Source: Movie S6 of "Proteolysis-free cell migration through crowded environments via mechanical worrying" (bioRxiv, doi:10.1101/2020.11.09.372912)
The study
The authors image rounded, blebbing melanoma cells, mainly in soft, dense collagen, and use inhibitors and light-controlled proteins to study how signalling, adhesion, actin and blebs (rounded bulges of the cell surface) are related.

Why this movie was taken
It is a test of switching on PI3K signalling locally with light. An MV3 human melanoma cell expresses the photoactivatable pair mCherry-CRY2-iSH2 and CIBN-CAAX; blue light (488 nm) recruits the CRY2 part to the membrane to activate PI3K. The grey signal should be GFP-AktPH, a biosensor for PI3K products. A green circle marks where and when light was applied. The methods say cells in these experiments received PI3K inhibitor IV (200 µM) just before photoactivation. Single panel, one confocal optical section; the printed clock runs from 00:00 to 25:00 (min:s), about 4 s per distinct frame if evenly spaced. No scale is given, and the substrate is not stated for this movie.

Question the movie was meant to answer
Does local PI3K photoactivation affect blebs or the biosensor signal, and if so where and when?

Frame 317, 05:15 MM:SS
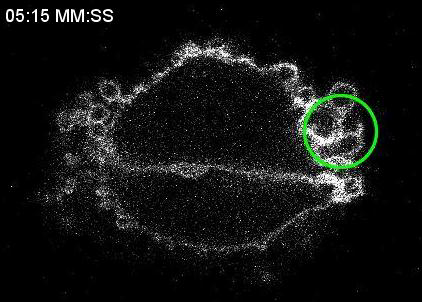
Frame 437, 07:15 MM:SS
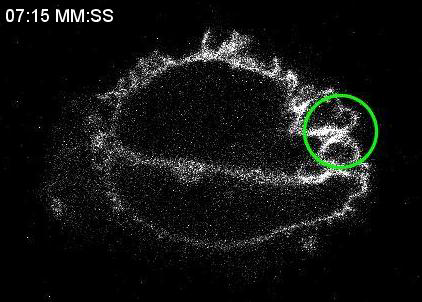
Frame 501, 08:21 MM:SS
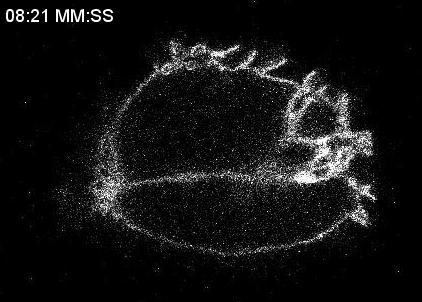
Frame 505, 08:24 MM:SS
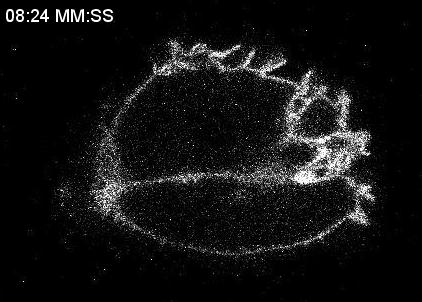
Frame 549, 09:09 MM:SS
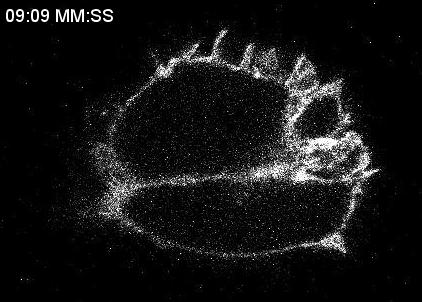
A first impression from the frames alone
Distinct blebs fade on the far flank during stimulation of the near flank and return as interior biosensor recovers. Seen: the far flank has many sharp rings at 00:00-03:57, becomes indistinct from about 05:00, and is mostly haze with few closed rings at 07:09-11:00. Large rings return at 15:42-18:33. My notes place this return alongside recovery of the interior biosensor. Inference: blebbing sites may compete for a shared pool, such as PI3K subunits, cortical contractility, pressure or membrane, giving long-range inhibition. Some far blebs clearly lie outside the section, so part of the loss could be optical, but the loss and return do not both fall at the abrupt focal jumps.

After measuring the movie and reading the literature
Blebs fade opposite a lit cell flank
In one melanoma cell, in-focus blebs vanish from the flank opposite a light spot that switches on PI3K and partly return later, but the top of the cell also loses blebs and a shift of the focal plane explains part of the loss, so the movie does not show that the two sides compete.

The tests that would show cause are missing: no sham light, no dead construct, no stack, no swap of the lit side. Everything below is one cell in one section.

Within that section the observation holds. The flank opposite the light carries 5-6 sharp blebs per frame before and just after light onset, none from 7 to 14 min, and 2-4 after 16 min. Bright membrane there falls to 1% of baseline at 9 min and recovers to about half. Most of the fade, and the return, are gradual, though the focal jump at 08:21 lowers the far signal further.

Two findings change its meaning. First, it is not special to the far flank. Of two testable unlit sectors, top and far, both lose blebs, the top at least as early. Round blebs give way to smooth membrane, spikes and sheets, and even the lit flank ends with fewer clear rings amid ruffles. Against a simple reversible effect, top rings do not return by 25 min, and the bottom has too few blebs to test.

Second, focus explains part of it. The line across the cell loses its original shape between 2 and 5 min, as the far blebs begin to blur. At 08:39 a brief plane change restores a similar shape and raises far bright membrane from 0.1% to 5.1%, against 10-14% at baseline. That section still lacks the large far blebs. I infer that some loss is real and some optical; the match is approximate, and focus alone is not excluded.

The interior biosensor falls by about a third during light and half-recovers at 14.85 min, against 20.85 min for the far membrane. Interior AktPH reports the biosensor, so it does not show that a pool of PI3K subunits runs short.

In the PA-Rac1 fibroblast the lit sector grows about five- to sixfold and two opposite sectors shrink by about 20-45%, but blebs persist, one opposite sector does not recover, and the adjacent sector was falling before light. This is a weak echo, not a repeat of the disappearance.

The paper reports proximal but not distal size increase and measures lit regions. Its Fig. S8 shows the far haze and return without comment. The nearest opened work shows distal effects of local PI3K activation through tension in neutrophil-like cells (also), and Rac activation retracts melanoma leader blebs locally. What is left as new is far-flank bleb fading in one blebbing cell. Volumetric imaging with alternating lit flanks and a dead control would decide.

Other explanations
1. Focus/tilt alone, about 0.27. For: septum change, haze, 60-fold sensitivity, and a further far drop at the 08:21 jump. Against: frame 520 lacks large far rings despite a baseline-like septum, and top blebs go while the top membrane stays sharp. Not excluded.
2. Competition for a shared pool (reader's idea), about 0.12. For: near and far bright area anticorrelate, -0.63; interior biosensor falls by about a third at or before the far loss; the PA-Rac1 movie shows lit-sector growth with far-sector decline. Against: the top sector loses blebs at least as early as the far one (rings at 4-5 min: top about 40%, far about 60% of the 2-4 min value); lit-flank rings also decline; interior AktPH reports the biosensor, not a limiting PI3K pool; interior half-recovers at 14.85 min, far membrane at 20.85. PA-Rac1 recruits no PI3K subunit, so that decline would favour membrane or pressure.
3. PI3K inhibitor added just before photoactivation, about 0.05. For: inhibitor reduces bleb volume (Fig. 3M). Against: bleb number is unchanged there, and far blebs return with no stated washout.
4. Phototoxicity or spontaneous waxing and waning, about 0.06. Return argues against lasting damage; no no-light control, and top rings not returning leaves slow decline possible.
5. Far membrane merely too dim to see. Not settled: the far-sector peak of 98 in frame 520, equal to baseline, includes the cell edge and does not measure blebs.

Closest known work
Nearest: PMC13279283 (passages read): opto-PI3K or opto-TIAM1 in HL-60 cells depletes Rac and activates Rho at the opposite side through protrusion and membrane tension. Same: local iSH2 recruitment with a distal effect. Differs: no bleb loss in the passages read; distal contraction could even favour blebs. What is left as new: fading of blebs on the unlit far flank of one blebbing melanoma cell.
PMC10553818 (passages read): opto-PI3K in HL-60; discusses protrusion-generated tension as a global inhibitor and winner-take-all protrusion. Same: long-range negative effect. Differs: actin pseudopods, not blebs.
PMC13364714 (passages read): PA-Rac1 at a leader-bleb tip in melanoma causes bleb retraction with tiny lamellipodia; Opto-EGFR also causes retraction. Same: activating this pathway removes blebs. Differs: local, at the lit site, confined cells.
PMC4072770 (abstract only): Arp2/3 inhibition shifts MCF10A cells toward amoeboid-like protrusions, the reverse switch.

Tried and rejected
A first interior region peaked at 7-8 min and stepped down at 8:21, suggesting depletion came after far loss; a smaller region clear of invading membrane showed a steady fall from 2 min, so that objection was dropped. A first septum tracker (per-column maximum) failed at 5-8 min and was replaced by path tracking. The ring detector gives false hits in the lit ruffles, so near-flank counts are upper limits. "Cell-wide" loss was narrowed to top and far: bottom has too few blebs, lower-right bright area rises and top rings do not return. The fixed top intensity region is affected by a downward drift of the outline (top edge y about 40 to 66), so its late fall to 0.05 is not used. PA-Rac1 area was re-measured with shift correction and brightness-scaled threshold; the decline stayed. Whether far-membrane PI3K product rises or falls could not be settled.

